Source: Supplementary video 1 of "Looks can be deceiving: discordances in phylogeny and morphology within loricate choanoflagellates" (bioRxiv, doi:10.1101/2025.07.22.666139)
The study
The authors characterise two cultured marine strains of loricate choanoflagellates, BEAP0094 and BEAP0360, comparing gene-based trees with cell and lorica shape (electron microscopy) and with live behaviour. Choanoflagellates are single-celled bacteria eaters with a flagellum and a collar of microvilli; loricates also build a lorica, a basket of silica strips around the cell. Loricates are traditionally sorted partly by division mode: in tectiform species the mother makes the daughter's lorica before division; in nudiform species the daughter leaves naked and builds its own.

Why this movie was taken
It is the live record for BEAP0094, isolated from Blanes Bay, Spain, and cultured with mixed bacteria. No treatment or fluorescent marker is described; the image is a single greyscale panel that looks like transmitted light. Optics, frame interval and duration are not given in the text available, and no clock is printed. 85 frames. Scale bar 5 µm.

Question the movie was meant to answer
What does a living cell of this strain do over time, and, if it divides, how do the cells and lorica behave?

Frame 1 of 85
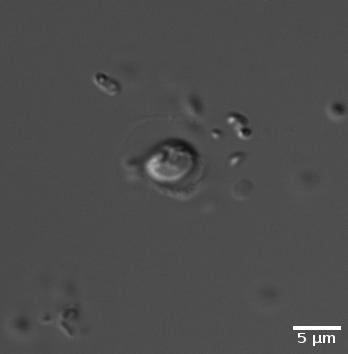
A loricate choanoflagellate feeds by beating a single flagellum, which pulls water through a collar of actin-supported microvilli. Bacteria caught on the collar are engulfed into food vacuoles. Around the cell, the lorica of silica strips is thought from other work to steady it against the flagellum's thrust and shape the feeding current. It also makes division awkward, because a rigid basket cannot simply be pinched in two. Tectiform mothers stockpile strips for the daughter beforehand, whereas nudiform daughters leave bare and build afterwards. The movie can show how this strain's daughter departs and whether it carries a lorica.

Here one cell, about 5 µm across, is still undivided, with no cleavage furrow. Its interior is uneven, with a rounded inclusion and a notch-like dark feature that could be nucleus, food vacuole or a surface fold; refractive contrast alone cannot tell. A faint arc standing well clear of the cell body is probably the lorica or its outer edge, and the granular crescent close to the opposite side may be lorica wall or gathered strips. A short blurred projection at one end could be collar, flagellar base or an attached bacterium. Prey-sized rods and cocci lie nearby, but none is visibly being ingested. Whether the cell is feeding or preparing to divide is not yet clear.

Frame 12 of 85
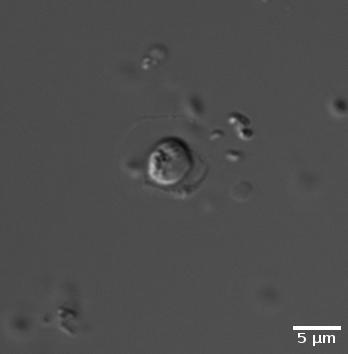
The cell keeps changing shape and rearranging its contents inside a lorica that stays put. It does not simply round up: a tilted oval becomes angular, then round, then pear-shaped, round and pear-shaped again, and ends as a slightly angular, upright oval. The cortex is therefore actively deforming; the basket is not pushing the cell around, because the faint outer arc hardly moves. Actomyosin tension probably drives this. Many cells round up before mitosis, but a choanoflagellate can also change shape while feeding or shifting in its lorica, and no furrow has appeared.

Dark granules now cluster on one side, leaving a smoother zone opposite that could be nucleus or a large vacuole. The earlier notch changed form and faded before this cluster appeared, so it was probably not a fixed structure. The granular crescent keeps its place as a gap to the cell becomes clearer, which favours material outside the cell: lorica wall or stored strips. Nearby bacteria tumble or drift, but none is seen being captured.

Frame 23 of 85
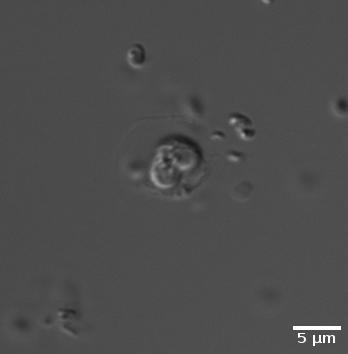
The cell has entered cytokinesis: a deep cleft splits it into two similar lobes still joined on one side. Until shortly before this it was single, its outline switching between round and oval, so the furrow appears fast compared with the long unsettled phase before it. That history makes the earlier rounding more likely to have been preparation for division than feeding.

The cleft is one-sided. It cuts through the smooth zone facing the granular crescent, while the dark granules remain at the junction between the lobes. An actomyosin ring probably drives it, ingressing unevenly. In other choanoflagellates division runs lengthwise, starting at the flagellar end, but no flagellum or collar is clear enough here to identify that pole. Each lobe has a smooth rounded area that could be a daughter nucleus.

The outer arc stays put, so the cell is cleaving inside the lorica. Whether the granular crescent is strips for a daughter remains open.

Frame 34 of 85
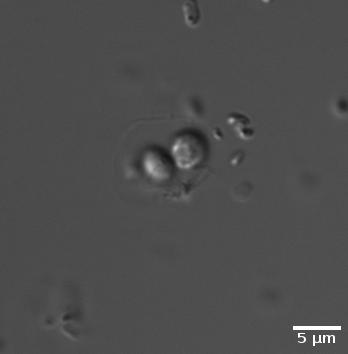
Cytokinesis is essentially complete: the two lobes have become two rounded cells, each about 3.5–4 µm across, touching at a narrow contact. Furrowing finishes fast. Early in the interval a short, granule-rich neck still spans the gap, and it is soon drawn in, mostly toward the cell beside the free bacteria. After that the pair separates only slowly. Cortical tension probably rounds each sister, though a thin cytoplasmic bridge could persist unseen.

The sisters are similar in size, so cleavage was roughly equal. One now looks smooth and oval while the other stays granular; the smooth one has probably shifted out of focus, so this is not evidence of unequal inheritance.

The outer arc holds its place, and the granular crescent stays behind as the cells move off it, exposing fine straight lines that look like lorica strips. That strengthens the case for extracellular material, but neither sister visibly carries a basket of its own, so tectiform or nudiform remains undecided.

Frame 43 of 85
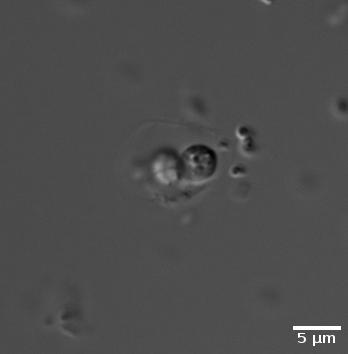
The sisters stay pressed together inside the shared lorica; the pause after cleavage ends with a shape change and a turn of the whole basket. For most of the interval they barely move. The granular sister then stretches toward the lorica wall and is round again by the end, about 3.7 µm across and lying close to the wall. That suggests an active cortex, probably actomyosin, though refocusing alters the outlines.

Late on, the outer arc, strip-like crescent, both cells and the small bacteria beside them shift in a common sense of rotation, while other nearby objects stay still. The basket therefore tilts with its contents, perhaps from a restarting flagellum or local flow; no flagellum is visible. The bacteria called "free" earlier are more likely tethered to the lorica, since they wobble in place and move with it.

The smooth sister now shows internal divisions, supporting focus rather than unequal inheritance. Neither sister has left, and no second lorica is visible.

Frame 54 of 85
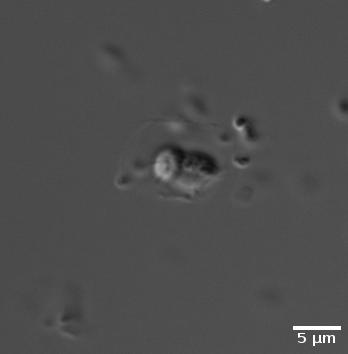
The granular sister is now polarising: over this interval it goes from a near sphere, through an egg shape, to a tapered form whose point faces away from the smooth sister, toward the tethered bacteria. The point comes and goes at first but holds later, unlike the earlier stretch, which reversed fully, so directed remodelling is more likely than brief cortical twitching. Actomyosin contraction probably drives it, and the point could be an emerging flagellar pole or a leading end pressing toward a gap in the lorica. No flagellum or collar is visible to decide between these.

The basket first rocks back: by about frame 47 the tethered bacteria have returned roughly 1 µm, undoing most of the late turn. The taper grows afterward with the outer arc nearly still, so tilting does not readily explain it. The smooth sister narrows, though focus or tilt may contribute. The strip-like crescent stays apart from both cells.

At frame 47 a small bacterium also arrives beside the smooth sister's side of the basket and then stays, wobbling in place. It has probably stuck to the lorica; it is not seen being eaten. Neither sister has left, so reshaping for departure is still a guess.

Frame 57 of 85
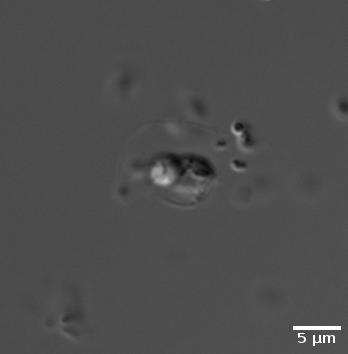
The granular sister keeps its polarity but does not lengthen further: it still tapers away from its partner, with a slightly blunter tip and a dark oval inclusion. The smooth sister reverses its narrowing and becomes nearly round again, with new light and dark zones inside. So the narrowing I noted was probably transient or partly a matter of tilt, not steady remodelling.

Only after this reshaping, in a late, quick shift, do both cells, the lower lorica edge and the tethered bacteria move together by roughly half to one micrometre, while the top of the outer arc and nearby loose objects barely move. The lorica therefore seems to pivot, perhaps pulled by a flagellum or cell movement, or by flow; none is resolved.

The former crescent now shows as a thin continuous curve beneath the cells, which favours lorica wall over a separate bundle of stored strips, though tilt or focus could help reveal it. The sisters remain in contact and neither has left.

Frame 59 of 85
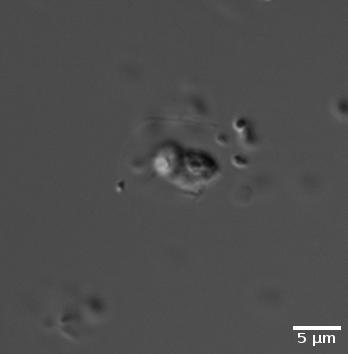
The lorica and the two sisters rock back, reversing the shift of the previous interval rather than continuing it, and the motion now looks like a roll in depth as well as a sideways pivot. The lower lorica edge and the smooth sister move about 1 µm toward the upper arc, the granular sister about 0.7 µm and the tethered bacteria about 0.4 µm, while more distant objects hold still. A silica basket is unlikely to shrink that quickly, so foreshortening by tilt is the better explanation for the edge closing on the arc. The small bacterium that settled beside the smooth sister's end sharpens into focus, which fits if it is attached to the tilting basket. A beating flagellum, the cells pushing on the wall or local flow could supply the force; none is resolved. The back-and-forth pattern suits a basket held by a flexible attachment.

The granular sister now looks broader, with granules around a central inclusion, so my earlier case for directed tapering is weaker: part of that shape may depend on viewing angle. Upper-arc lines now run almost straight, like lorica strips seen nearly edge-on. The sisters stay in contact inside the basket, with no visible departure.

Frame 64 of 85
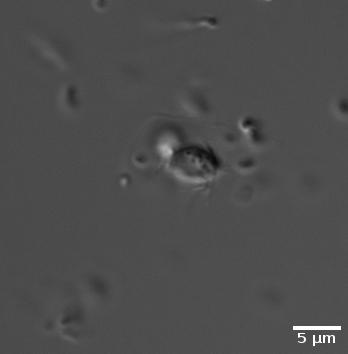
The smooth sister slides around the granular one inside the lorica. It moves steadily about 1.5–2 µm toward the upper arc and blurs as it changes depth, going from beside its partner to beyond one end of it, but the distance between their centres stays near 3.5 µm and a narrow contact remains. The pair is therefore rearranging more than separating. The granular sister stays near its place as a distinct oval. The arc and tethered bacteria shift much less, so basket roll alone does not readily explain this.

The granular sister also shows fine bristles: short spikes at the end away from its partner, and a fan of thin lines beneath it. The lines beneath appear just where the lower lorica curve closes on the cell, so they are probably the same material seen at a new angle: maternal ribs or strips already outside the cell. Strips carried by this sister, which would favour tectiform division, microvilli or filopodia remain possible. A longer filament below this cell appears, fades and returns at another angle, which suggests a moving flagellum, though a strip passing through focus could do the same.

The lower curve has broken into diverging lines, so my preference for lorica wall over stored strips is now weaker. Neither sister has left the basket.

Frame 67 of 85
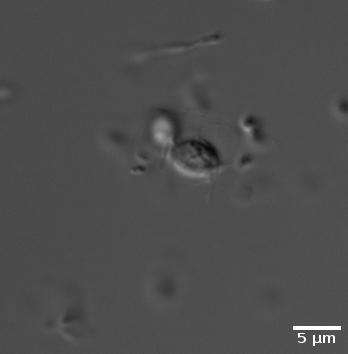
The sisters now begin to separate inside the lorica. The smooth sister moves roughly 1.5 µm toward the upper arc and the granular one follows by about 0.6 µm, so their centres go from about 3.6 to 4.3 µm apart. The smooth sister also stretches from a round blob into an oval whose narrowed base stays at the junction. The move is steady, and its far end now reaches where the upper lorica arc ran. The arc itself has faded, so I cannot tell whether the cell is pressing on the wall, passing through an opening or simply lying above it. This could be the daughter starting to leave, perhaps pushed by its own cortex or a flagellum, but the shared direction also fits a pivot of the pair, and focus contributes to the changing outline.

Fine parallel lines stand out at the junction, and others lie along the granular sister's shoulder. They persist, which favours rigid silica strips over filopodia, though which cell owns them is unclear. The filament below the granular sister now holds nearly the same direction, weakening my flagellum suggestion. A thin line from this sister's tip toward the nearby bacterium could be a lorica strip that tethers it.

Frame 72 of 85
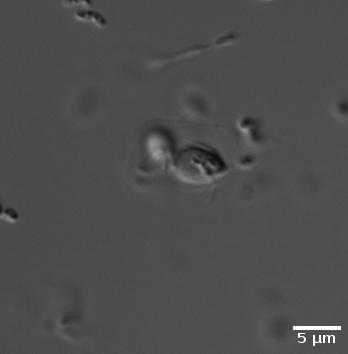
The two sisters swing back together inside the lorica, so the apparent departure has stalled. The smooth sister first holds its place, then in a late, quick move drops about 2 µm away from the upper arc. The granular sister moves about half as far, and the bacteria beyond its pointed end hardly move. That gradient looks like a pivot about that end, perhaps driven by a flagellum, cortical pushing or flow; none is resolved.

The lorica outline then reappears as a thin line above both cells and a faint curve around the smooth sister's outer side. My suggestion that this daughter was starting to leave now looks premature.

The granular sister becomes more pointed, and its inclusions form an irregular row, though tilt may contribute. Separate fine lines along its shoulder and at the junction persist, favouring silica strips outside the cells. They could be a daughter's set, as in tectiform division, or maternal ribs. The filament below changes angle again, so a flagellum remains possible.

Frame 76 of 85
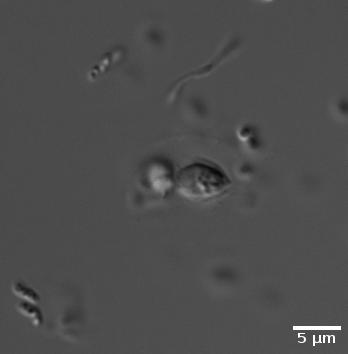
The lorica and its two sisters swing further in the same direction, bringing the cells almost side by side. After a brief near-pause, the smooth sister moves about 3 µm away from the original arc position, the granular sister about 1.5–2 µm. The upper lorica edge follows by about 1.5 µm and the tethered bacteria by about 1 µm, so much of this is basket pivot and roll, with no daughter leaving.

Loose bacterial clusters drift the same general way, and the nearby filamentous bacterium bends toward the basket during the quick phase. That favours local flow as a contributor, perhaps from a flagellum or the surrounding medium; no beat is resolved.

The granular sister keeps its pointed spindle shape through the turn, supporting real polarity. Fine lines now follow both its flanks toward the tip, while the filament below folds closer and becomes indistinct. They could be strips around this daughter, favouring tectiform division, but maternal ribs converging at one end would look similar.

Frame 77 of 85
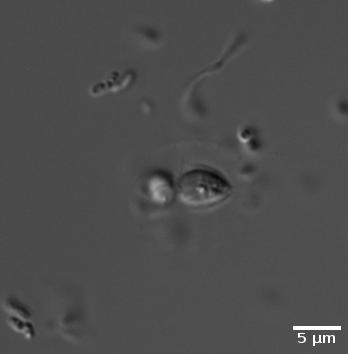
The lorica and both sisters continue the same slow swing, with no daughter leaving. The smooth sister moves about 1 µm further from the original arc position, the granular sister about 0.7 µm and the upper lorica edge about 0.6 µm, while the tethered bacteria beyond the pointed end barely shift. That again suggests a pivot near those bacteria. A loose bacterial chain well outside the basket drifts almost 2 µm and the filamentous bacterium bends more sharply, so water movement probably contributes; no flagellar beat is resolved.

The granular sister stays a pointed spindle while its inclusions change appearance, probably through slight roll or streaming. Fine lines hug both its flanks and move with it, while the faint outer lorica arc stands about 3 µm away. Seeing both together makes a separate set of strips around this daughter more plausible, favouring tectiform division. Optical fringes at the cell edge or maternal ribs remain alternatives. The smooth sister shows no comparable lines, but it is out of focus.

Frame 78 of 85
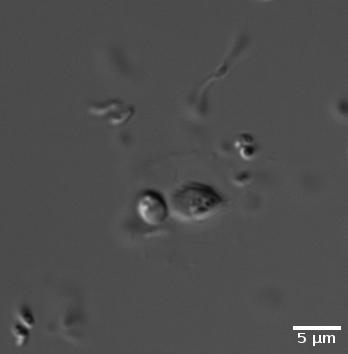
The two sisters and their lorica are now carried along more as a whole, which weakens my idea of a fixed pivot near the tethered bacteria. Those bacteria move about 1 µm, the upper lorica edge about 1 µm, the granular sister about 1.5 µm and the smooth sister about 2 µm. A loose bacterial chain outside drifts about 3 µm the same way, so flow probably drives much of this, with some basket roll.

The roll brings the smooth sister into focus as a rounded cell with a crisp edge, and a narrow gap now separates it from its partner, though a thin bridge could go unseen. It shows no strips on its surface; a short line beneath it could be lorica wall or an attached rod-shaped bacterium. The granular sister has several stacked lines along one flank, converging at its point. So only one sister is closely associated with strips, but this contrast cuts both ways. Tectiform division could leave a daughter carrying strips. Nudiform division would leave a bare, round juvenile beside a sister that keeps the maternal lorica, whose ribs converge at its base. Neither has left.

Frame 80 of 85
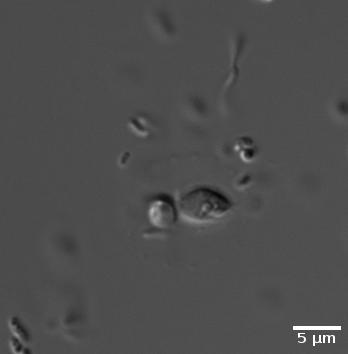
The two sisters move together inside the lorica, about 1 µm along their shared axis toward the granular cell's pointed end, while the basket's swing nearly stops. At first the cells, the bacteria near the point and the short line beneath the smooth sister shift slightly as a group. Then the cells advance, the smooth one more than its partner, while the upper arc, that line and those bacteria barely move. The cells are therefore probably loose within the basket. A loose bacterial chain just outside moves along the same axis in the same sense by about 1 µm in the last step, so water passing through the open basket could push them; a flagellum or cortical activity remains possible, but none is resolved.

The granular sister keeps its spindle shape, so its polarity still looks real. The stacked flank lines merge into one smooth dark edge, which weakens my case for a separate strip set, though roll or refocusing could hide strips. Its dark inclusions now appear as bright, rounded vesicle-like bodies, probably for the same reason.

A thin upright line marks the junction between the sisters, perhaps a lorica strip or the cells' edges. They travel as a pair, and neither leaves the basket.

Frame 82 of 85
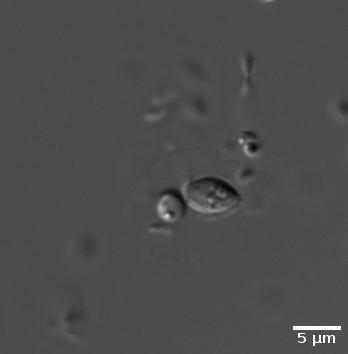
The lorica and both sisters now swing back toward the original arc position, reversing the earlier drift. The cells move about 1.1 µm, while the upper lorica edge, the tethered bacteria and the short line beneath the smooth sister move about 0.75 µm, so most of this is the basket moving with its contents. The loose bacterial chain nearest the basket also turns back and moves about 1.5 to 2 µm in the same general sense, so a reversing local current is a strong candidate. A more distant chain keeps going the other way and leaves, so the flow is not uniform; elastic recoil of the attachment or an unseen flagellum could add to it.

The granular sister broadens into a fuller spindle, about 5.5 µm long. A thin outline now hugs its lower flank, and the upright line at the junction curves around its rear and travels with it. This revives the idea of strips close to this cell, so their loss at frame 80 was probably focus; they could be its own or the maternal lorica's, and optical fringes remain possible. The smooth sister shows no such outline, though its edge and one dark-and-bright inclusion are now crisp. The pair stays together inside the basket.

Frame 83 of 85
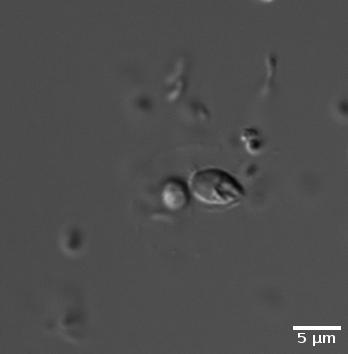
The lorica and both sisters keep swinging back toward the original arc position, and again the motion is graded. The smooth sister and the short line beneath it move about 1.3 µm, the granular sister about 1 µm and the tethered bacteria about 0.5 µm. That suits a basket turning about a point nearer the granular cell's tip, which partly revives the pivot idea. The nearest loose bacterial chain moves about 4 µm in the same general direction, much farther than the basket, so the current is probably swinging a tethered basket; no flagellar beat is resolved.

The granular sister keeps its spindle form, but its rounded inclusions give way to a sharp, dark wedge with straight bright edges near the point. This could be a fold or pit at a developing flagellar pole, or strips crossing the cell. The smooth sister blurs at the same time, so roll or refocusing may have revealed it. Fine lines also stand just off the lower flank, with tiny bristles at the rear shoulder, modestly favouring strips around this cell. Whether they are a daughter's own set, as in tectiform division, or maternal ribs is not shown, and neither sister leaves.

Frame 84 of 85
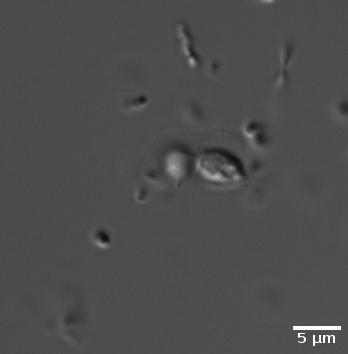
The lorica and both sisters swing back further and faster than before, nearly levelling the pair. The smooth sister moves about 3 µm toward the original arc position, the granular sister and upper lorica edge about 2 µm, and the tethered bacteria only about 0.5 µm. This gradient again supports a pivot near the granular cell's tip. The nearest loose bacterial chain moves almost 4 µm the same general way, so water movement is the likely driver of this swing; no flagellar beat is resolved.

The smooth sister becomes teardrop-shaped, with a short spike at its narrow end. The spike could be an emerging flagellum or collar, a membrane retraction fibre, or a lorica strip or bacterium lying beneath; the cell is blurred, so polarisation is only a guess. A narrow gap now opens between the sisters.

The granular sister's dark wedge gives way to elongated, bright-edged inclusions, weakening my suggestion of a flagellar pit. A faint outline still follows its lower flank, but it is too diffuse to distinguish strips from an optical fringe. The reappearing outer arc spans both cells, so neither has left.

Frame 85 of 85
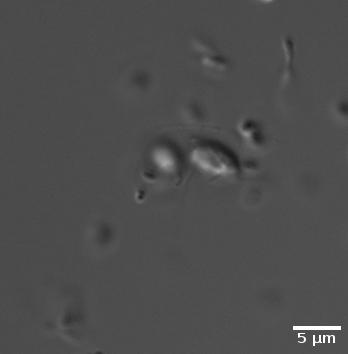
The sisters draw apart inside the lorica, opening the widest gap since cleavage. The smooth sister moves about 1.5 µm away from its partner and toward the upper arc, while the granular sister moves about 1 µm. The arc and tethered bacteria shift only about 0.3 µm, so basket swing alone is a poor explanation. Cortical pushing, an unseen flagellum or stirred water could separate them. No bridge is visible, though a thin one could be missed.

The smooth sister leaves last frame's "spike" almost in place and becomes oval again, so I withdraw the suggestion that it was polarising. The spike now lies among fine, diverging lines in the gap and below the granular sister, as silica strips would. They could be a daughter's set or maternal ribs, and focus has also changed.

The granular sister keeps its spindle shape. The arc still spans both cells, so the movie ends with division inside the lorica shown, but without a clear departure or a firm tectiform or nudiform verdict.

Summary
A loricate choanoflagellate must divide inside a silica basket that cannot be pinched in two. This cell repeatedly changes shape within a nearly still lorica (frames 1–22), probably through cortical actomyosin. A one-sided cleft splits it by frame 23, and by frame 34 two rounded sisters of similar size touch at a narrow contact. The sisters then stay together while the basket tilts, rocks back and tilts again (about frames 42–60). By frame 54 one sister tapers; it later becomes a lasting spindle, while its partner stays mostly round to oval. A bacterium sticks beside the basket at frame 47 and remains. The partner slides around the spindle (frames 59–64), moves outward (frames 64–67) and swings back by frame 72. Basket and cells then swing away from the original arc position and return (frames 72–84). A loose bacterial chain reverses with them, so water movement is the likely driver. By frame 85 a clear gap separates the sisters, with the lorica arc still above both. Flagellar beating and prey ingestion are never resolved. No clock is given, so durations are unknown.

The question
The movie answers it partly. It clearly shows that this strain can divide within the maternal lorica: one cell at frame 1, a cleft at frame 23, two cells by frame 34. The basket does not visibly split. Afterwards the sisters reshape, move and draw apart (frames 54–85), but neither is seen leaving. Fine lines near the spindle-shaped sister (frames 60–67, 72–78, 82–85) could be a daughter's strips, as in tectiform division. They could equally be ribs of the maternal lorica around the sister that keeps it, leaving the round, bare sister as a naked nudiform juvenile. In tectiform species the strips are stored at the mother's collar until division (PMC5046948), and no such store is identified here. No complete second lorica appears. The movie alone settles neither mode, but it is compatible with nudiform division.

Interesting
First, similar-sized sisters take different shapes: one becomes a pointed spindle, the other stays rounder (frames 54–85). In the study's companion recording, one sister keeps its place, elongates and shows a collar and flagellum, while the other stays round at its flagellar end and then goes. The spindle here may likewise be the sister that stays. I am fairly confident of the shapes, less of the fates; a longer recording with flagellar and silica labels could test this.

Second, the cleft is deeper on one side at frame 23, and a granule-rich neck lingers before frame 34. Furrowing may start at one pole. Confidence is moderate, because one focal plane can hide the other side; live myosin and membrane markers would show the ring.

Third, the basket and cells often move in a graded way, least near the spindle's tip and the neighbouring bacteria (frames 72–84), and in step with the loose chain outside. A current may be swinging a basket hinged by an attachment there. Confidence is good that water moved with them and lower for the hinge, since frame 78 showed more general drift and the last separation (frame 85) ran against the chain. Tracer beads, controlled flow and electron microscopy of the same cell could test both.

